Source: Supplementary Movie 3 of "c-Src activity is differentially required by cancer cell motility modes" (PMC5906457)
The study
The authors use A375 cells, a human melanoma line carrying BRAF V600E, and change the activity of the tyrosine kinase Src with drugs or by expressing Src variants. They film the cells on adhesive glass, on uncoated glass, in collagen and under confinement to see how they move.

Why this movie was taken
It shows a cell expressing wild-type c-Src on an adhesive surface, for comparison with a cell expressing a constitutively active Src mutant filmed in a separate movie. One A375 cell sits on fibronectin-coated glass and is imaged by spinning disk confocal microscopy; no drug is mentioned. Three panels show the same cell: left, EGFP-c-Src (grey); middle, FusionRed-paxillin, a focal adhesion marker (grey); right, composite with c-Src green and paxillin red. The printed clock runs from 0 to 360 min over 121 frames, so about 3 min apart. No scale bar is visible in the frames seen.

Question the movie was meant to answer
How do cell shape, cell position, and the distributions of c-Src and paxillin behave over time in a cell expressing wild-type c-Src on fibronectin?

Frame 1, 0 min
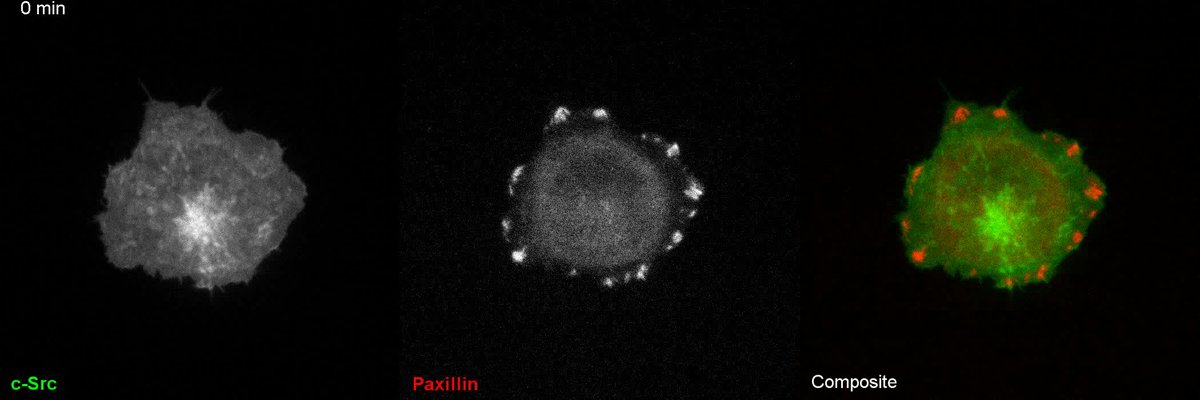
This A375 melanoma cell grips fibronectin through integrins, which cluster when bound and recruit talin, paxillin, FAK and Src into focal adhesions that couple actomyosin tension to the glass. Src is anchored to membranes by its myristoylated N-terminus. From other work, Csk keeps wild-type Src mostly closed by phosphorylating its C-terminal tyrosine, and integrin engagement opens it locally, so that it phosphorylates FAK, paxillin and p130Cas and promotes adhesion turnover and Rac-driven protrusion. The movie asks how a cell carrying this regulatable kinase behaves, as the comparison for a constitutively active mutant.

At the start the cell is well spread but not clearly polarized: paxillin marks separate adhesions around nearly the whole margin, so traction is probably shared among many directions, with no obvious front or rear. Fainter paxillin over the cell body is probably the soluble pool in the thicker centre. EGFP-c-Src lies diffusely across the cell, probably largely on the plasma membrane, and concentrates in a radiating, off-centre cluster, likely endosomes or Golgi gathered around the centrosome. It is not obviously enriched at the adhesions, though its signal reports location, not activity. Thin processes on one side could be filopodia or retraction fibres; one frame cannot distinguish them.

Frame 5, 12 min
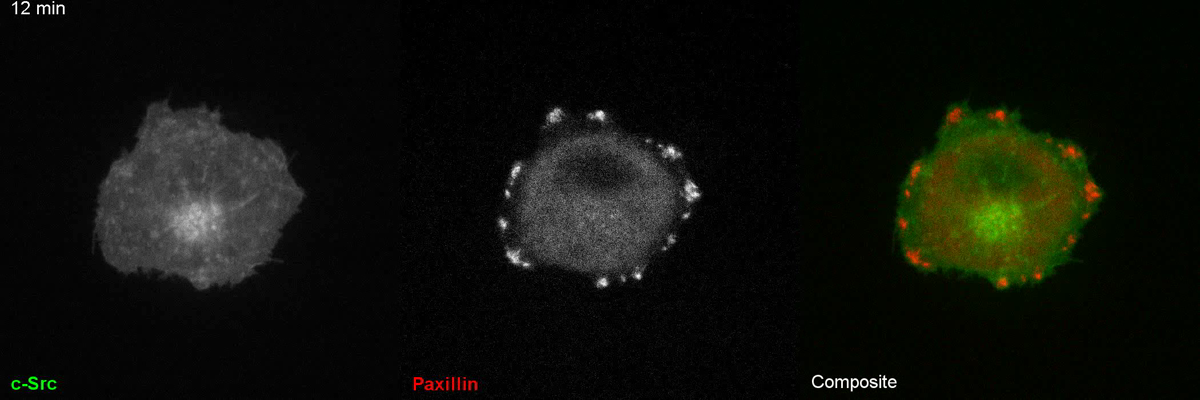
The cell stays anchored while its edge and membrane traffic keep moving. Most paxillin-marked adhesions hold their places for 12 min, so the integrin–actomyosin linkages beneath them probably remain loaded even as individual molecules exchange. Some remodel: several along the lower-right margin shrink, while the upper-right and lower-left patches lengthen along the edge. With gains and losses spread around the margin, no front emerges and the cell body does not travel.

Thin processes appear and vanish at different places within single 3-min intervals. Of the original pair, one is gone and the other is shorter by 3 min, and both are gone by 6 min; this favours exploratory filopodia over retraction fibres, though some could be either.

The central c-Src pool changes from a spiky aster to a rounder cluster, with streaks briefly extending from it, probably tubular carriers on microtubules. It dims together with the whole cell, almost entirely within the first 3 min, so this is probably a display or acquisition step rather than c-Src leaving the pool. The paxillin-poor oval beside it becomes clearer, probably the nucleus entering the optical section. c-Src still shows no obvious enrichment at adhesions.

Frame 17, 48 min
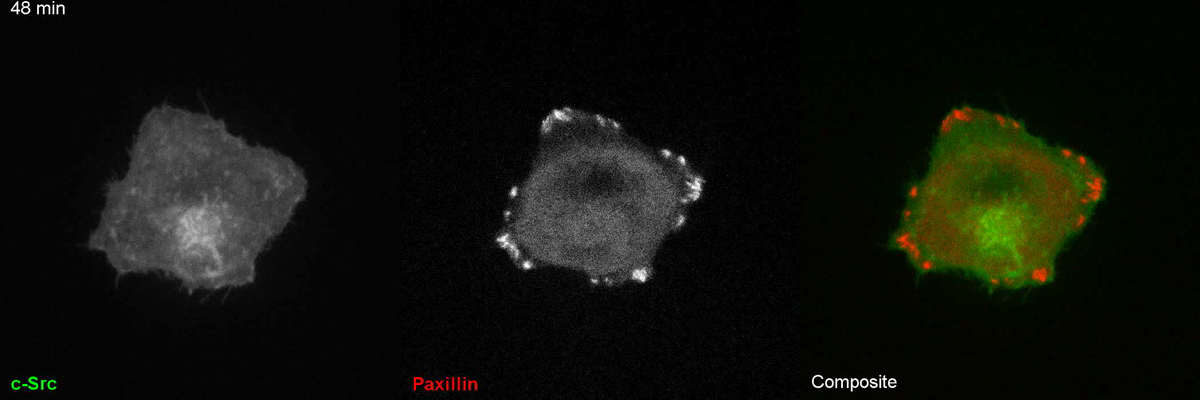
The cell is consolidating its grip at a few corners, changing from a rounded outline to a roughly four-cornered one without travelling. Paxillin spots between the right and lower-right corners shrink and mostly disappear by about 30 min, and that margin draws inward. The lower-right adhesion brightens early, by 18 min, then persists. Paxillin also thins along the upper-left flank, while the lower-left group reorganizes into a cluster at a sharpening corner. Contractile actin bundles probably span the weakly attached sides and load the corners, where tension would reinforce the remaining adhesions; actin and force are not visible here. Differences in local adhesion turnover could also produce this pattern.

With strong grip on several opposing sides, no corner becomes a clear front. The central c-Src pool keeps its place beside the probable nucleus but alternates between aster-like and more compact forms, so the earlier rounding was a fluctuation, consistent with continuing membrane traffic. Even at the enlarged adhesions, c-Src shows no obvious enrichment.

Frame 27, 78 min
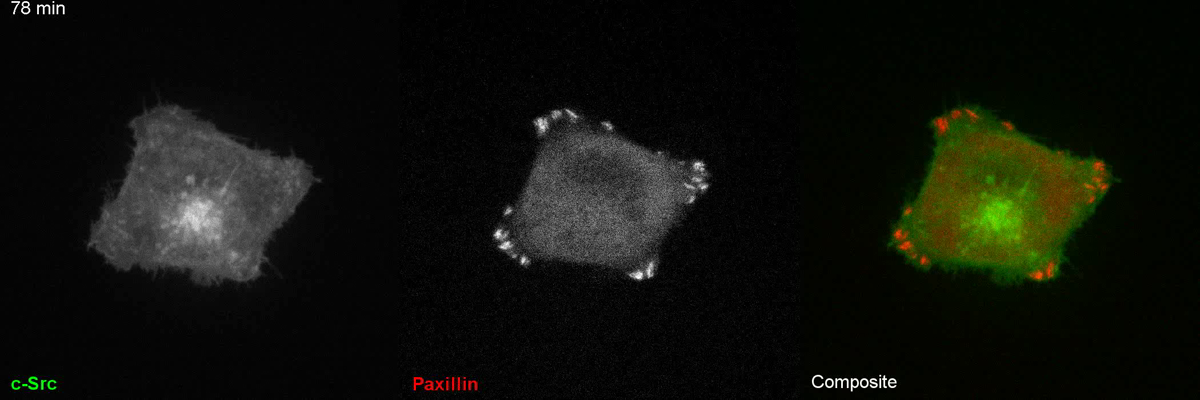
The cell is finishing its retreat onto four anchored corners, still without travelling. Side adhesions are lost mostly after 63 min: the last spot on the right flank fades by about 72 min, and by 78 min the lower-margin spots and those leading to the right corner are gone or barely visible. The sides then straighten or bow inward, as expected if contractile actin arcs span between corners, though simple loss of anchorage could also let the edge recoil. The diffuse paxillin, roughly round at 48 min, now reaches the straight sides, so the thicker body probably fills a quadrilateral and thin lamella remains mainly at the corners.

The corners are not static. The compact lower-right adhesion resolves into neighbouring streaks, and the right cluster also rearranges, suggesting turnover within sites that persist. Opposed corners probably balance traction, so no front wins.

c-Src stays concentrated near the nucleus, where a fine streak extends outward at 78 min, probably a tubular carrier; adhesions still show no clear enrichment.

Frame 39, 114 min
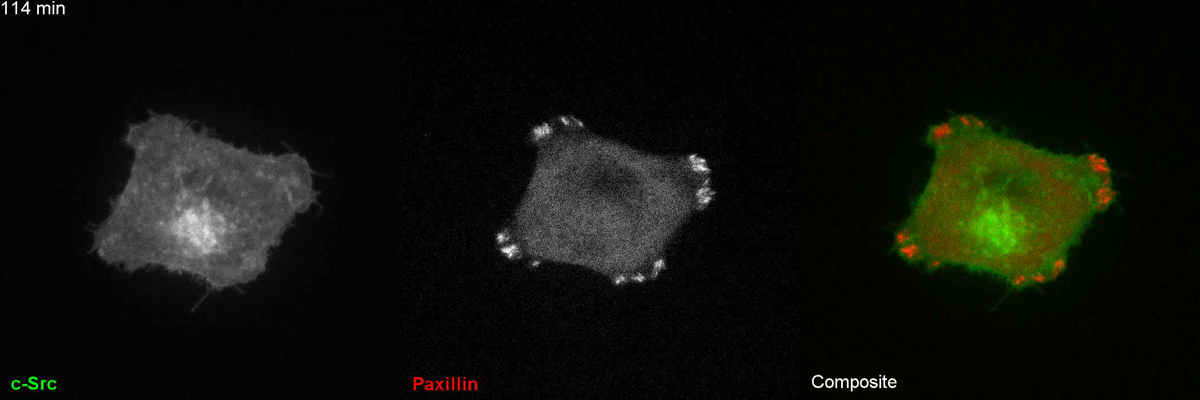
The cell keeps its four-cornered grip and stays in place, but it is now remodelling the corners, each in its own way. The upper-left and lower-left groups prune their flanks: the lower-left group's uppermost paxillin spot is lost by about 90 min, and the isolated spot on the upper flank fades by 108 to 114 min. The right corner loses its inner spots as its outer adhesions resolve into two groups along a broader, rounder edge, as expected if a small protrusion renews adhesions near its margin. The lower-right corner gains small spots from about 102 min, and by 114 min its compact pair has become a spaced row, so grip there is probably spreading along the edge.

These local changes do not add up to a front, probably because the opposing corners still hold. c-Src stays concentrated beside the probable nucleus, and adhesions that grow, split or fade show no obvious c-Src enrichment. That does not exclude local activation or a small pool hidden by the membrane signal.

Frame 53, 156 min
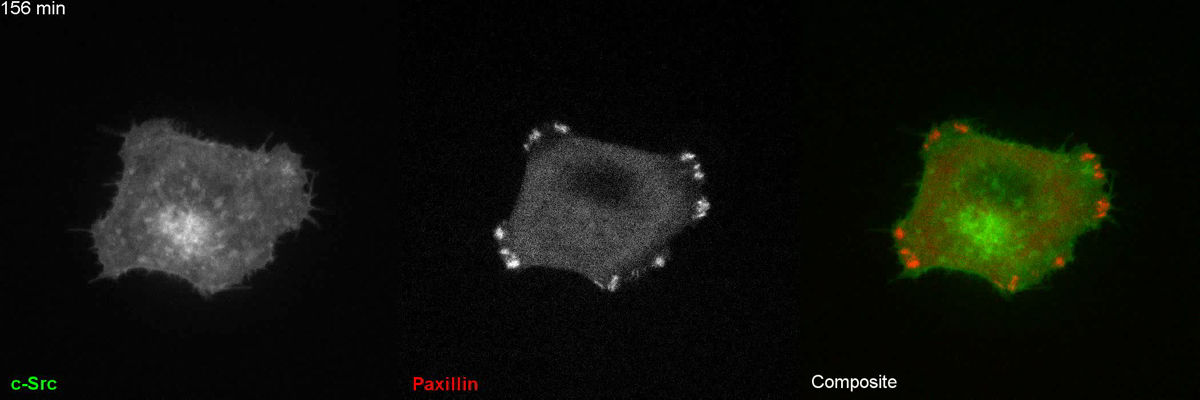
The cell keeps turning over its grip while staying in place, and it has converted its lower-right corner from a row of adhesions into two separate anchors. That row first grows to four paxillin spots at 129 to 135 min, extending the spread noted earlier. Its middle then disassembles and is nearly empty by 156 min. One anchor stays at the right end of the row and the other sits at a sharpened lower tip, beside a more deeply concave lower margin. This fits tension concentrating on the surviving sites, though local turnover alone could select them.

The right corner broadens as its two adhesion groups move apart and the upper one breaks into smaller spots. The upper-left corner briefly forms a nearly continuous arc around 129 min, then thins to smaller patches. Short processes keep appearing and vanishing around the margin, so exploration remains undirected.

The perinuclear c-Src pool alternates between tighter and looser forms without lasting enlargement, and by 144 to 156 min it has shifted slightly toward the left flank, probably as endosomes or Golgi rearrange. c-Src is still not obviously enriched at assembling or disappearing adhesions.

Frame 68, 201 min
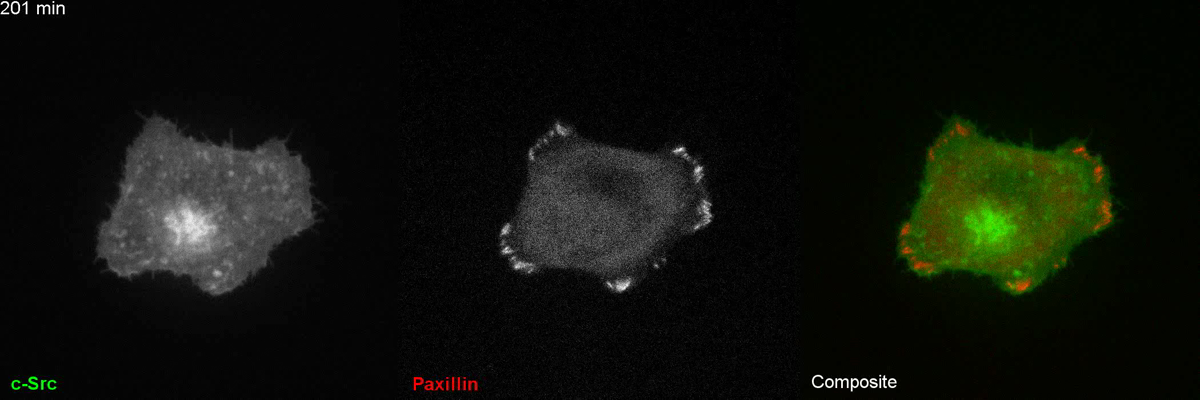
The cell is still anchored at its corners without travelling, but one of the two lower-right anchors has failed. The anchor at the right end of the former row lengthens into a streak by 171 to 186 min, shrinks by 192 min and leaves only faint paxillin spots at 201 min. The lower-tip anchor persists and becomes broader and brighter, probably as load and paxillin recruitment shift to it. Growth just before disassembly suggests that enlarging an adhesion does not guarantee its survival.

At the right corner, the lower group swells around 180 to 192 min, then spreads along the edge, while the upper-left group rebuilds an arc of small spots. Local renewal therefore continues without a front.

The perinuclear c-Src pool is broadest around 180 to 189 min, when long streaks leave it at 186 min, one toward the lower-left corner, probably tubular carriers on microtubules. Those streaks are gone by 192 min and finer ones appear at 195 min. The pool then compacts by 198 to 201 min and scattered puncta stand out; a focus shift could contribute, since the nuclear shadow also fades. Adhesions still show no clear c-Src enrichment.

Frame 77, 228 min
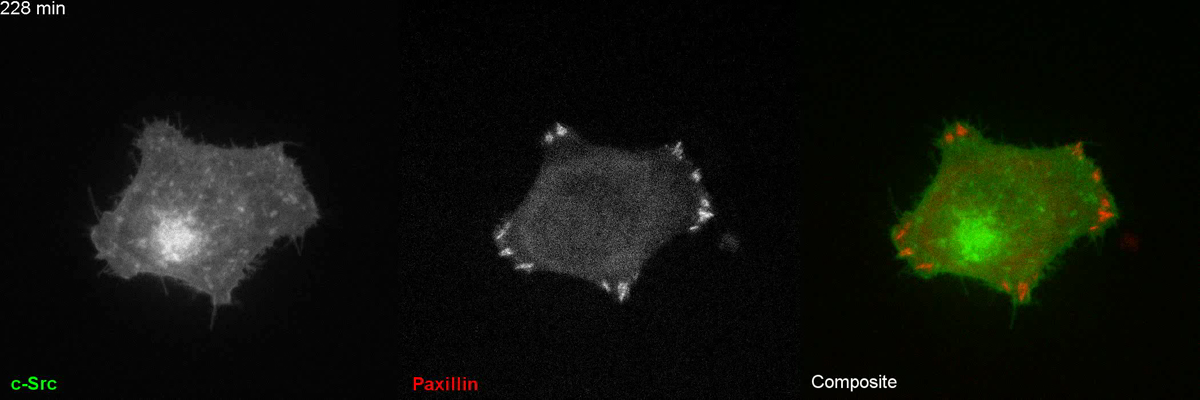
The cell is concentrating its grip at the tips of its corners while staying in place. The last faint paxillin spots of the failed lower-right anchor vanish by about 210 min, and that flank then bows inward as the lower corner sharpens. A fringe of fine c-Src-labelled processes stays along this flank from about 213 min, unlike the brief processes elsewhere, so these are probably retraction fibres. The tip anchor changes from one broad patch into a large adhesion with a smaller neighbour. At the upper left, the arc rebuilt earlier was short-lived: its flank spots disappear, the last by 228 min, leaving two compact adhesions at the tip. The right side's two groups now occupy separate corners, making the cell roughly five-pointed, and both break into smaller units late in the interval. Tension between corners probably favours tip adhesions, although local turnover could also remove the flank spots.

A long process extends from the lower tip at 216 min, is gone by 219 min, and another is present at 228 min, so exploration there is repeated but brief.

The perinuclear c-Src pool extends toward the nucleus around 219 to 222 min, then becomes rounder, larger and nearer the lower-left corner by 228 min, consistent with ongoing membrane traffic. c-Src still shows no clear enrichment at adhesions.

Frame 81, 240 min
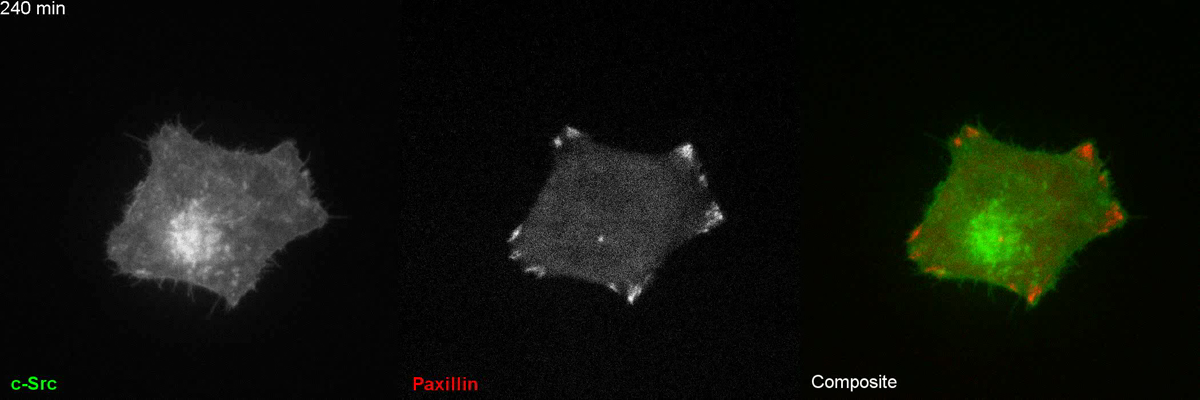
The cell is pruning weaker flank adhesions while reinforcing its corners, still without a front. At the upper right, small paxillin units become one large wedge by 240 min, as the separate spot below them thins. The lower-tip anchor persists while its smaller neighbour weakens, and the right corner enlarges until about 234 min, then breaks up again. Load probably shifts to surviving tips, though local turnover could also select them. The adhesions shift together after 234 min without a matching change in shape, which suggests stage drift rather than crawling.

A paxillin spot appears within the perinuclear c-Src pool by 234 min and brightens. It moves relative to the marginal adhesions, favouring a vesicle, perhaps an endosome or lysosome, over an adhesion fixed to glass. Overlap does not show that both proteins share one compartment.

The lower process is longest at 231 min and still long at 237 min; by 240 min only a shorter process remains beside the tip. c-Src streaks extend toward the probable nucleus at 237 min and the pool loosens, while marginal adhesions still show no clear c-Src enrichment.

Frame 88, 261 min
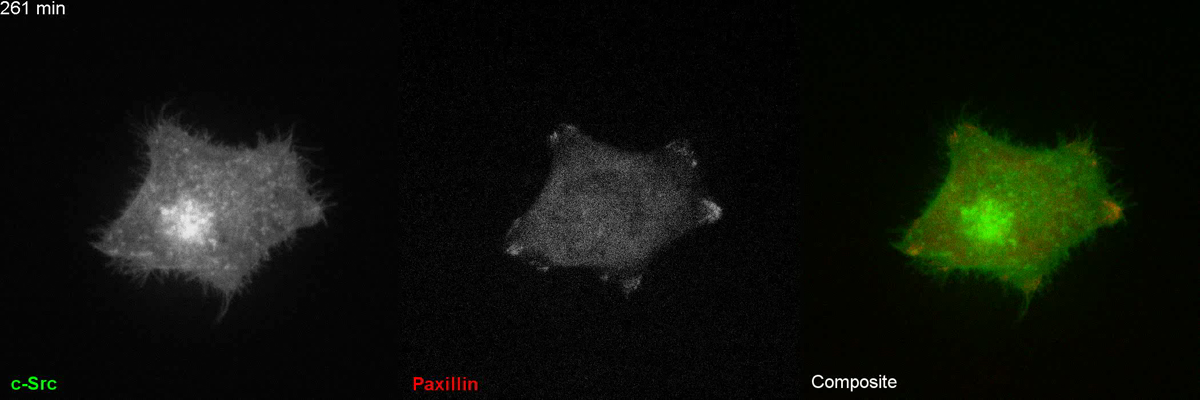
The cell is weakening its grip at most corners while the right corner consolidates, so anchorage is becoming less evenly shared. The right corner's broken paxillin units merge into a compact patch by about 252 min, which remains brightest at 261 min. The upper-right wedge spreads and splits from 252 min, leaving faint spots; the reinforcement noted at 240 min was therefore brief. The lower-tip anchor also fades after 252 min, and the left corners retain only small or faint patches. Adhesion disassembly probably explains much of this, but a focus shift could exaggerate the nearly simultaneous dimming after 255 min.

The corners largely hold their positions, and fine processes multiply around much of the margin, especially at 258 to 261 min. Their spread favours undirected filopodial exploration, although some near fading adhesions could be retraction fibres.

The perinuclear c-Src pool compacts and puncta scatter through the cell, probably vesicles. The paxillin spot within the pool is no longer distinct by 258 min, consistent with a mobile vesicle leaving the optical section. c-Src still shows no clear adhesion enrichment.

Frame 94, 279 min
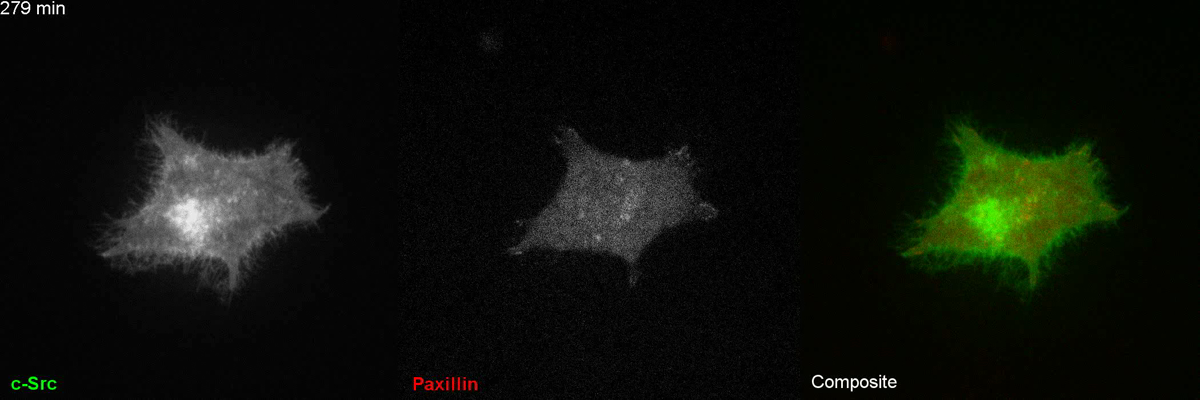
The cell is losing its grip and contracting between its corners, a stronger retreat than the earlier local remodelling. Paxillin at the right corner drops sharply by 267 min, so its consolidation was brief, and the other corners keep only faint streaks or spots. Because the dimming persists while the sides draw inward, a focus shift alone is unlikely; adhesions are probably disassembling as actomyosin tension pulls the margin back. By 276 to 279 min the lower and upper-left corners are narrow stalks between concave sides.

A dense fringe of c-Src-labelled processes is left outside the retreating margin, especially at the lower left. This now favours retraction fibres over filopodia for many of them. The retreat occurs on several sides, so it is not directed crawling; early rounding is possible, but unproven.

Paxillin puncta come and go inside the body, probably vesicles. A smaller c-Src cluster gathers near the upper-left corner from 270 min, while the main pool stretches downward by 279 min, suggesting endomembrane rearrangement.

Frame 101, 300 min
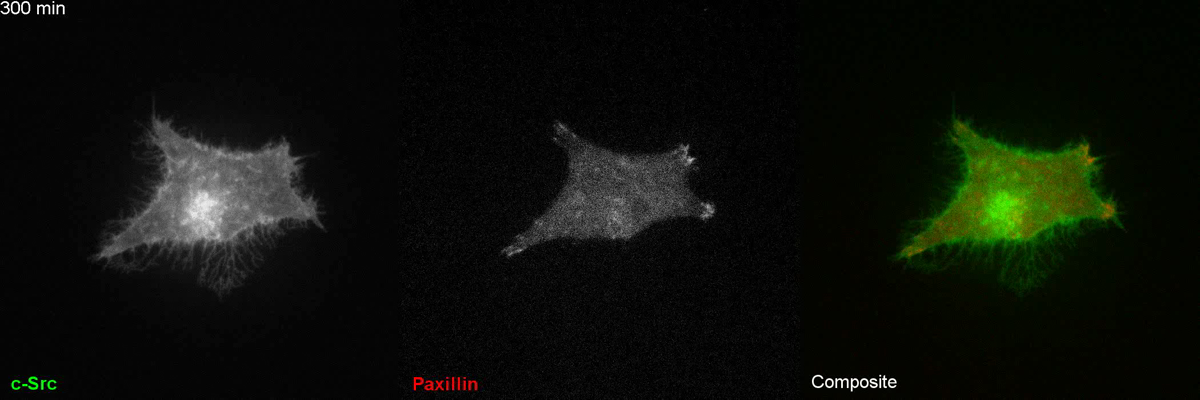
The cell gives up its lower corner and regains grip at the other four, so the retreat resolves into a selective loss of anchorage. The lower corner keeps faint paxillin at its tip until 288 min while its stalk thins; by 294 min both paxillin and stalk are gone and the margin has pulled up toward the body. The c-Src-labelled membrane stays behind as a branched fan tracing the former corner, strong evidence for retraction fibres still attached to fibronectin.

Paxillin then brightens at the upper-right and right corners, especially from 294 min, and more modestly at the left corners. Traction released below has probably shifted load onto these sites, though sharper focus could add to the brightening. This weakens the earlier suggestion of early rounding; the cell remains spread, without a front.

The paxillin puncta beside the c-Src pool fade after 288 min, and the pool loosens into lobes. c-Src is still not obviously enriched even at the renewed adhesions.

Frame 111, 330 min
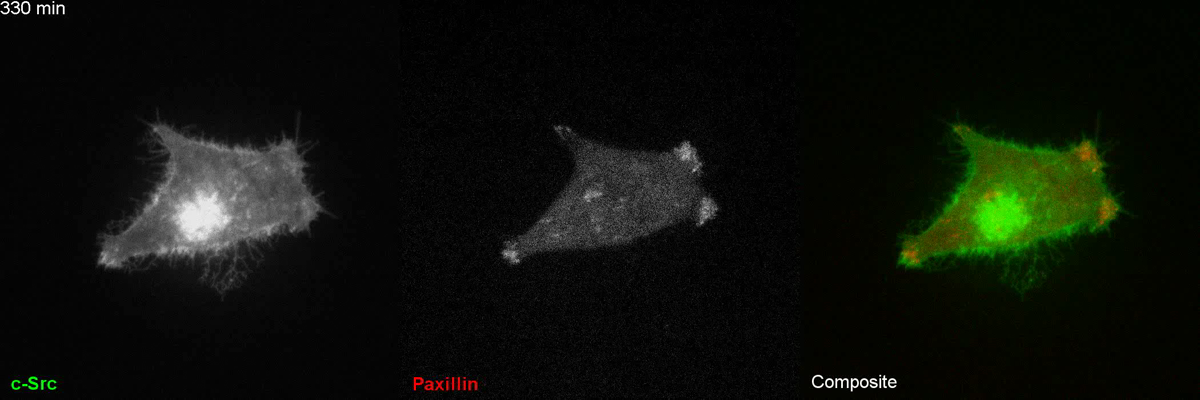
The cell is re-anchoring on the sites that survived the loss of its lower corner, and grip now lies mainly along an axis from the lower-left corner to the two right-hand corners. Paxillin patches at the upper-right and right corners enlarge from about 306 min, the upper one spreading along the edge, while the lower-left streaks condense into a compact patch as that tip broadens. Released load has probably been redistributed here, with small protrusions supplying room for new adhesions. The upper-left corner instead narrows and keeps only faint paxillin, so it may fail next. With both ends of the axis strengthening, the cell still has no front and does not travel.

The retraction fibres below persist but thin out, consistent with gradual detachment or resorption.

The perinuclear c-Src pool enlarges and brightens, especially by 321 min, perhaps as endosomes gather or internalized membrane returns; focus could contribute. Paxillin puncta reappear within and beside it, and their changing positions favour vesicles. Short paxillin marks in the lower-left arm behave differently: one stays in nearly the same spot from about 303 to 330 min, which favours a small ventral adhesion. c-Src at the growing adhesions stays within about a tenth of its level beside them.

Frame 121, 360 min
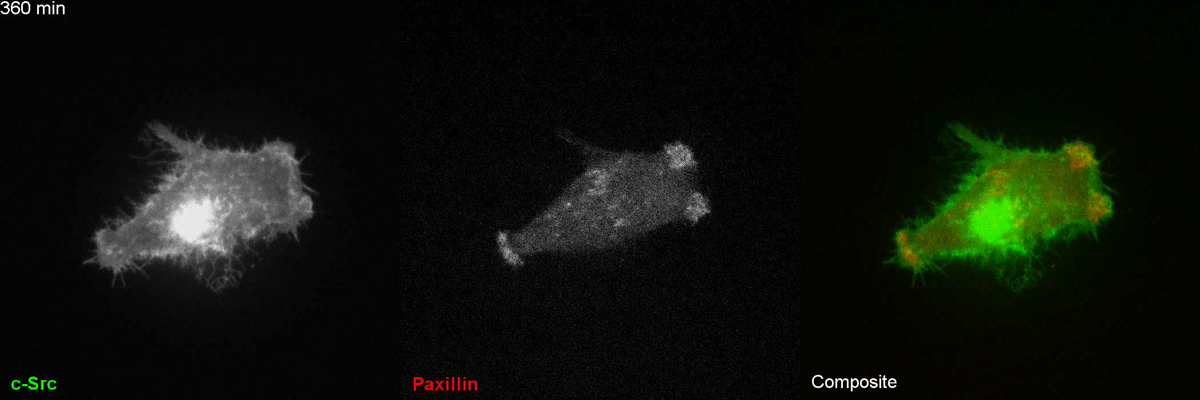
The cell is giving up its upper-left corner and settling onto the axis between its lower-left and right-hand corners, bearing out the failure suspected at 330 min. Paxillin at the upper-left tip fades to almost nothing by 354 to 360 min, leaving a c-Src-labelled stalk with fibres beside it. The lower-left tip widens as its compact patch becomes a paxillin band along the edge, and the upper-right corner rounds out around its adhesion. Local protrusion probably renews grip at both ends, so the cell elongates without a clear front.

The stationary paxillin marks in the lower-left arm hold until about 348 min and then weaken. Meanwhile streaks appear beneath the central body, faintly by 339 to 342 min and clearly from 345 min, and stay in roughly the same region to 360 min. This favours ventral adhesions over drifting vesicles for these streaks, though not for the brief spot near the c-Src pool.

The perinuclear c-Src pool stays compact. c-Src brightens modestly at the upper-right edge from about 351 min, but this could be folded membrane. After six hours of adhesion turnover, the cell has changed shape while remaining largely in place.

